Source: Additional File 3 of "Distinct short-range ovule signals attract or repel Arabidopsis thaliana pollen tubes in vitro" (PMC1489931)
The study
The authors pollinate the stigma of a pistil, cut it at the junction between style and ovary, and lay it on agarose pollen growth medium with excised ovules about 2 mm away. Pollen tubes leave the cut style and grow over the medium, and their behaviour around ovules is filmed.

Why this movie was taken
It is one of two example time-lapses of an ovule approached by more than one pollen tube. Only 20–30 pollen grains were put on the stigma so that single tubes could be followed. Pollen carries LAT52:GFP (pollen-specific promoter, Columbia background), so tubes are green, also inside the opaque ovule. Pistils and ovules come from the male-sterile mutant ms1 (Landsberg), whose female parts are normal and unpollinated beforehand. The large dark rounded body is the ovule; the blue is probably the bright-field channel (not stated). Single panel, wide-field microscope, one frame every 10 min, clock printed in red (0–210 min). Scale bar 100 µm.

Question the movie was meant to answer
How does each pollen tube grow when it comes near the ovule, and does this differ between tubes or over time?

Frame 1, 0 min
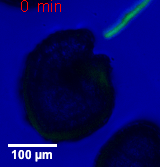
A pollen tube is a single tip-growing cell: secretory vesicles fuse at its apex, adding membrane and wall, while the tube carries two sperm cells to the ovule. The ovule's integuments enclose the embryo sac and leave one opening, the micropyle, beside the stalk-like funiculus. Other work shows that the synergids just inside secrete attractant peptides (LUREs), that tubes gain competence to respond by passing through the stigma and style, and that a tube reaching a synergid normally bursts and releases its sperm. Usually only one tube enters each ovule. With ovary tissue removed, this assay tests what signals from the ovule itself do to a tube's direction and speed, and whether a later tube is treated differently from the first.

At 0 min, one LAT52:GFP tube has crossed the medium and its tip lies about 40 µm from a notch between two lobes of the ovule. The notch is probably the micropylar region next to the funiculus, though I cannot tell which lobe is which. The tube is nearly straight and its cytoplasm fills it to the tip, suggesting a live, intact cell; one frame cannot show attraction. No tube is seen entering the ovule, so its faint diffuse signal is probably autofluorescence, a baseline for judging later entry.

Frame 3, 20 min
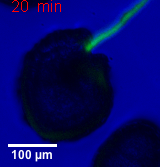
The first pollen tube keeps extending at its tip and has reached the ovule, arriving at the notch I took to be the micropylar region. It gains about 20 µm in each 10 min interval, roughly 2 µm/min, so neither nearing nor touching the ovule has visibly slowed secretion and wall building at the apex. The tip meets the edge of one lobe by 10 min. By 20 min it has turned slightly toward the notch and overlaps the ovule margin there.

That small turn fits steering by a short-range ovule attractant, probably LUREs acting through the tip's receptors and shifting where vesicles fuse. Deflection along the lobe's surface could look the same. I cannot yet tell whether the tip is inside the micropyle or lying over or under the integument. The LAT52:GFP signal stays confined to an intact tube, and the diffuse signal deeper in the ovule is unchanged, so nothing indicates discharge. Its stronger-looking tip is partly contrast against opaque tissue.

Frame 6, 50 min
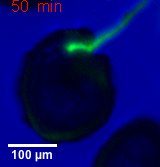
The first pollen tube turns sharply at the notch and then slows, which suits a tube entering the micropyle and nearing the synergids. Between 20 and 30 min its tip bends by roughly 45–50° toward the lobe it first touched and advances about 25–30 µm. It then gains only about 10 µm by 40 min and 5 µm by 50 min, to below 1 µm/min. This turn is much stronger evidence for local guidance than the slight one before, though the integument could still be channelling the tip.

The slowdown comes after contact, so its cause is probably local: tight tissue resisting the tip, or signals from the ovule. In other work on this kind of assay, tubes slow within about 50 µm of functional ovules but not of heat-treated ones (PMC2844068). Growth out of the focal plane could also shorten the apparent advance. LAT52:GFP brightens near the tip, while the shank outside stays filled, losing only about 10% in its far part, so the tube is not yet visibly emptying. It keeps a defined outline and its tip still creeps on, so the halo around it is probably scattered light, not discharge.

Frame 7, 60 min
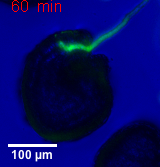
The first pollen tube is still growing at its tip and makes a second sharp turn inside the ovule outline, so its earlier slowdown was not the start of a permanent arrest. The tip moves about 17–20 µm past its 50 min position, back near the rate it had on open medium. It bends by roughly 40° or more, toward the outer side of the lobe it had been following. The tube may have squeezed through a tight stretch or followed a new attractant direction, but curved integument layers could also channel it.

The focus is sharper now, and the old tip position remains bright as a bend. My earlier slowdown may therefore partly reflect growth along the viewing axis, and this rebound may be overstated too. LAT52:GFP stays within a narrow tube, with no spreading patch, so discharge is not visible. The shank outside is now about a quarter dimmer, which could be cytoplasm moving forward, although the change of focus coincides with it. Whether the tip is inside the micropyle remains unresolved.

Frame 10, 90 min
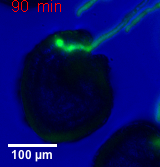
The first pollen tube has stopped advancing, and its end has become a round, LAT52:GFP-rich body about 15 µm wide. This body appears by 70 min and brightens and enlarges through 90 min, almost exactly where the tip lay at 60 min. Arrest deep inside the ovule outline suits arrival at a synergid, but the body itself does not show it. In a companion movie of this assay, the GFP spot of a discharging tube jumps in size within one 10 min interval after a long pause, whereas in another, unsuccessful tubes stall with similar round ends. The gradual build-up over 20 min therefore fits an intact, swelling tip at least as well as discharge. In other work, tube and synergid stay in contact for about 45 min before both burst (PMC10879309). The shank still holds GFP, so sperm release is unproven.

Two later tubes now approach, one beside the first tube's shank at about 3 µm/min and one toward the top of the lobe at about 2 µm/min. Their tips are roughly 85 and 80 µm from the notch, with no clear slowing or avoidance yet. GFP also appears at the neighbouring ovule, probably from another tube.

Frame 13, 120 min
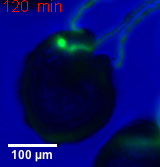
The two later pollen tubes reach the ovule's surroundings but neither enters the notch, and they respond differently. The tube beside the first tube's shank swings away from it onto a path past the notch, coming no closer than about 55 µm, and nears the outer side of the other lobe. It holds about 2.5 µm/min, so it steers without losing tip secretion. This could be repulsion by an occupied ovule, lost attraction or simple wandering. The upper tube extends at about 1.6–1.9 µm/min, meets the lobe, then turns by roughly 90° along its surface toward the notch side. That could be residual attraction or contact guidance.

The first tube's end stays fixed and swells further, to about 16 by 20 µm by 110 min, while its outside shank loses about half its LAT52:GFP between 90 and 120 min. Cytoplasm is therefore collecting at the end without tip advance. That fits discharge into a synergid, but a swollen, intact tip could draw in cytoplasm too. Focus and brightness shift at 120 min, so the end's slight dimming there need not be biological. At the neighbouring ovule, the GFP band lengthens about 55–65 µm, probably another tube growing in or over it.

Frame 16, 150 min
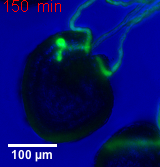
Both later pollen tubes now turn toward the notch, so the detour past it did not last, and occupation by the first tube has not kept them away. The upper tube rounds the lobe at about 2 µm/min and reaches the notch, crossing the first tube's path. The other tube turns in to the ovule margin by 130 min, then bends by more than 90° and by 150 min runs along or under the other lobe, its tip about 15 µm from the notch. That return weakens my suggestion that it was being repelled, though a brief repulsion remains possible. Continued attractant release would explain both paths, but contact with the lobes could also steer them.

LAT52:GFP from the first tube now extends about 30 µm beyond its round body to a second swelling, faintly by 140 min and clearly by 150 min. Discharged cytoplasm may be spreading through a synergid, but its narrow shape and rounded end fit renewed tube growth at least as well. In a companion movie of this assay, stalled tubes push new processes out of similar round bodies, so the earlier arrest may not be final. Sharper focus at 150 min exaggerates how suddenly this extension and the right-hand tube's last stretch appear.

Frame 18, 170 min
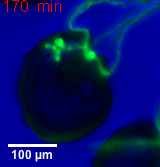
The right-hand pollen tube arrests in the notch. It gains only about 8 µm by 160 min, then its end stays put and becomes a LAT52:GFP-rich body about 13 µm wide, while its outside shank dims. This resembles the first tube's swelling but lies near the ovule surface, so the tip is probably swelling without having reached a synergid. Crowding or a local inhibitory signal could explain the arrest. The upper tube also slows, gaining about 11 µm and then little, and ends beside this body. Both later tubes thus reached the notch, but neither is seen going deeper.

Two more tubes are approaching. In transmitted light, a blurred tube, outside the focal plane, leaves the right-hand tube's shank by 160 min and turns in between the two outside shanks, advancing nearly 30 µm toward the notch by 170 min. Another joins the upper tube's path.

The first tube's GFP now forms a second arm, faint at 160 min and reaching about 25–30 µm from its round body by 170 min. Discharged cytoplasm could be spreading along two paths, but slender arms with rounded ends also fit branching of an intact tube.

At the neighbouring ovule, a faint process projects beyond the margin, so that tube may be passing over or under it rather than entering.

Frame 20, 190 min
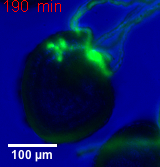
The right-hand pollen tube's end swells greatly in the notch and may burst there. Its LAT52:GFP body grows from about 13 µm to roughly 28 by 20 µm at 180 min and 33 by 24 µm at 190 min, while its outside shank dims to little more than an outline. That is far wider than a tube, so cytoplasm may be spilling between the lobes. Overlapping tubes and glare could enlarge it, however, and in a companion movie a stalled tube swells at its end and then grows on, so rupture is not established.

The blurred tube between the two outside shanks also keeps growing at nearly 3 µm/min. It bends toward the notch and reaches its edge by 190 min, so yet another tube comes to this occupied ovule.

A faint process now runs from the swollen body along the other lobe, reaching about 30 µm by 190 min. It appears before the blurred tube arrives, so it is probably the upper tube growing on or new growth from the right-hand tube's swollen end. Another tube follows the upper tube's path: GFP thickens outside the first lobe, then a short new tip appears at its margin.

The first tube's round body dims as one arm fills, fitting redistributed cytoplasm. The neighbouring ovule's tube advances about 20–25 µm beyond the margin, supporting passage over or under it.

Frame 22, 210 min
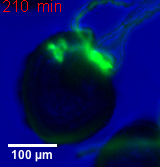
A fifth pollen tube, the one following the upper tube's path, reaches the crowded notch, so tubes are still arriving more than two hours after the first tube's arrest. Its short tip from 190 min crosses the lobe directly by 200 min, about 35 µm at roughly 3.5 µm/min, cutting across the upper tube's bend. Continued attractant release could explain this, though the lobe or earlier tubes may guide it. The blurred tube that came in between the shanks shows no further advance beyond the notch edge.

The upper tube's bend dims while LAT52:GFP in the notch spreads into a mass about 55 µm long. One or more tubes may be discharging there, but swollen, overlapping tubes would look the same. The faint process hooks back toward the ovule around the other lobe, so whichever tube made it is not simply leaving.

Deeper inside, one arm of the first tube's GFP widens without lengthening, fitting redistribution of cytoplasm rather than growth. The neighbouring ovule's tube has stopped. No later tube is seen following the first inward, and sperm delivery remains unproven.

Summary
Pollen tubes grow by secretion at the tip, and ovules guide them; other work attributes this to synergid peptides. The first tube crossed the medium at about 2 µm/min, reached the notch by 20 min, turned sharply by 30 min and slowed below 1 µm/min until 50 min. It turned again by 60 min, then stopped, and from 70 to 110 min its end swelled into a round, LAT52:GFP-rich body. Its outer shank lost about half its GFP between 90 and 120 min, and GFP formed two arms by 170 min. This fits either discharge, perhaps into a synergid, or a swollen tip that branched; sperm delivery was not visible.

Two later tubes came near from 90 to 120 min. One swung past the notch, the other followed the lobe, and by 150 min both had turned back toward it. The right-hand tube arrested by 170 min and its end swelled greatly near the surface, perhaps bursting. A fourth tube, out of focus and clearest in transmitted light, grew in between the outside shanks and reached the notch edge by 190 min. A fifth arrived by 200 min, as GFP in the notch spread into a mass about 55 µm long. No later tube was seen following the first inward.

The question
The movie answers partly. Tubes grew differently: the first went almost directly to the notch, turned inside the ovule outline and stopped deep within it (0–90 min). The next two took detours but kept growing at about 1.6–3 µm/min, then returned to the notch and slowed or stopped there (120–170 min). The fourth and fifth came in at nearly 3 and about 3.5 µm/min (160–200 min). The change over time is therefore clearest in entry, not in open-medium speed.

The paper labels its companion time-lapse as repulsion by a targeted ovule. Here the right-hand tube's swing past the notch (100–120 min) could be such a repulsion, but its return argues against a lasting one. In intact pistils a stricter block at the funiculus sets in about 45 min after the first tube enters it (PMC11169409). Here four tubes reached the notch later than that, so the block may be weak on an excised ovule, may act only on entry, or may need successful reception of the first tube. One ovule, 10 min intervals, changing focus and contact with lobes cannot separate attraction, repulsion and mechanical guidance.

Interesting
1. The right-hand tube's end swells and its shank dims in the notch (170–190 min). Crowding or an inhibitory signal may stall the tip so that it swells, or a rupture signal may act outside the embryo sac. Swelling is clear; rupture is uncertain, because stalled tubes in a companion movie swell and then grow on. Test with a membrane marker and calcium reporter, using wild-type and *feronia* ovules, whose synergids fail to trigger normal bursting.

2. The first tube's GFP forms two arms after its tip stops (140–170 min), and one later widens (210 min). Cytoplasm may be spreading through or between embryo-sac cells, or the tube may be branching. The narrow arms with rounded ends, and new processes from stalled tips in a companion movie, make branching at least as likely. Test by confocal imaging with synergid and sperm-nucleus markers.

3. At the neighbouring ovule, a tube appears to cross and emerge beyond the margin (160–190 min) without a swollen end. That ovule may be unattractive, or the tube may lie in another plane, out of reach of its micropyle. Confidence is low. Test with z-stacks, then present fresh tubes to ovules of known stage and orientation.

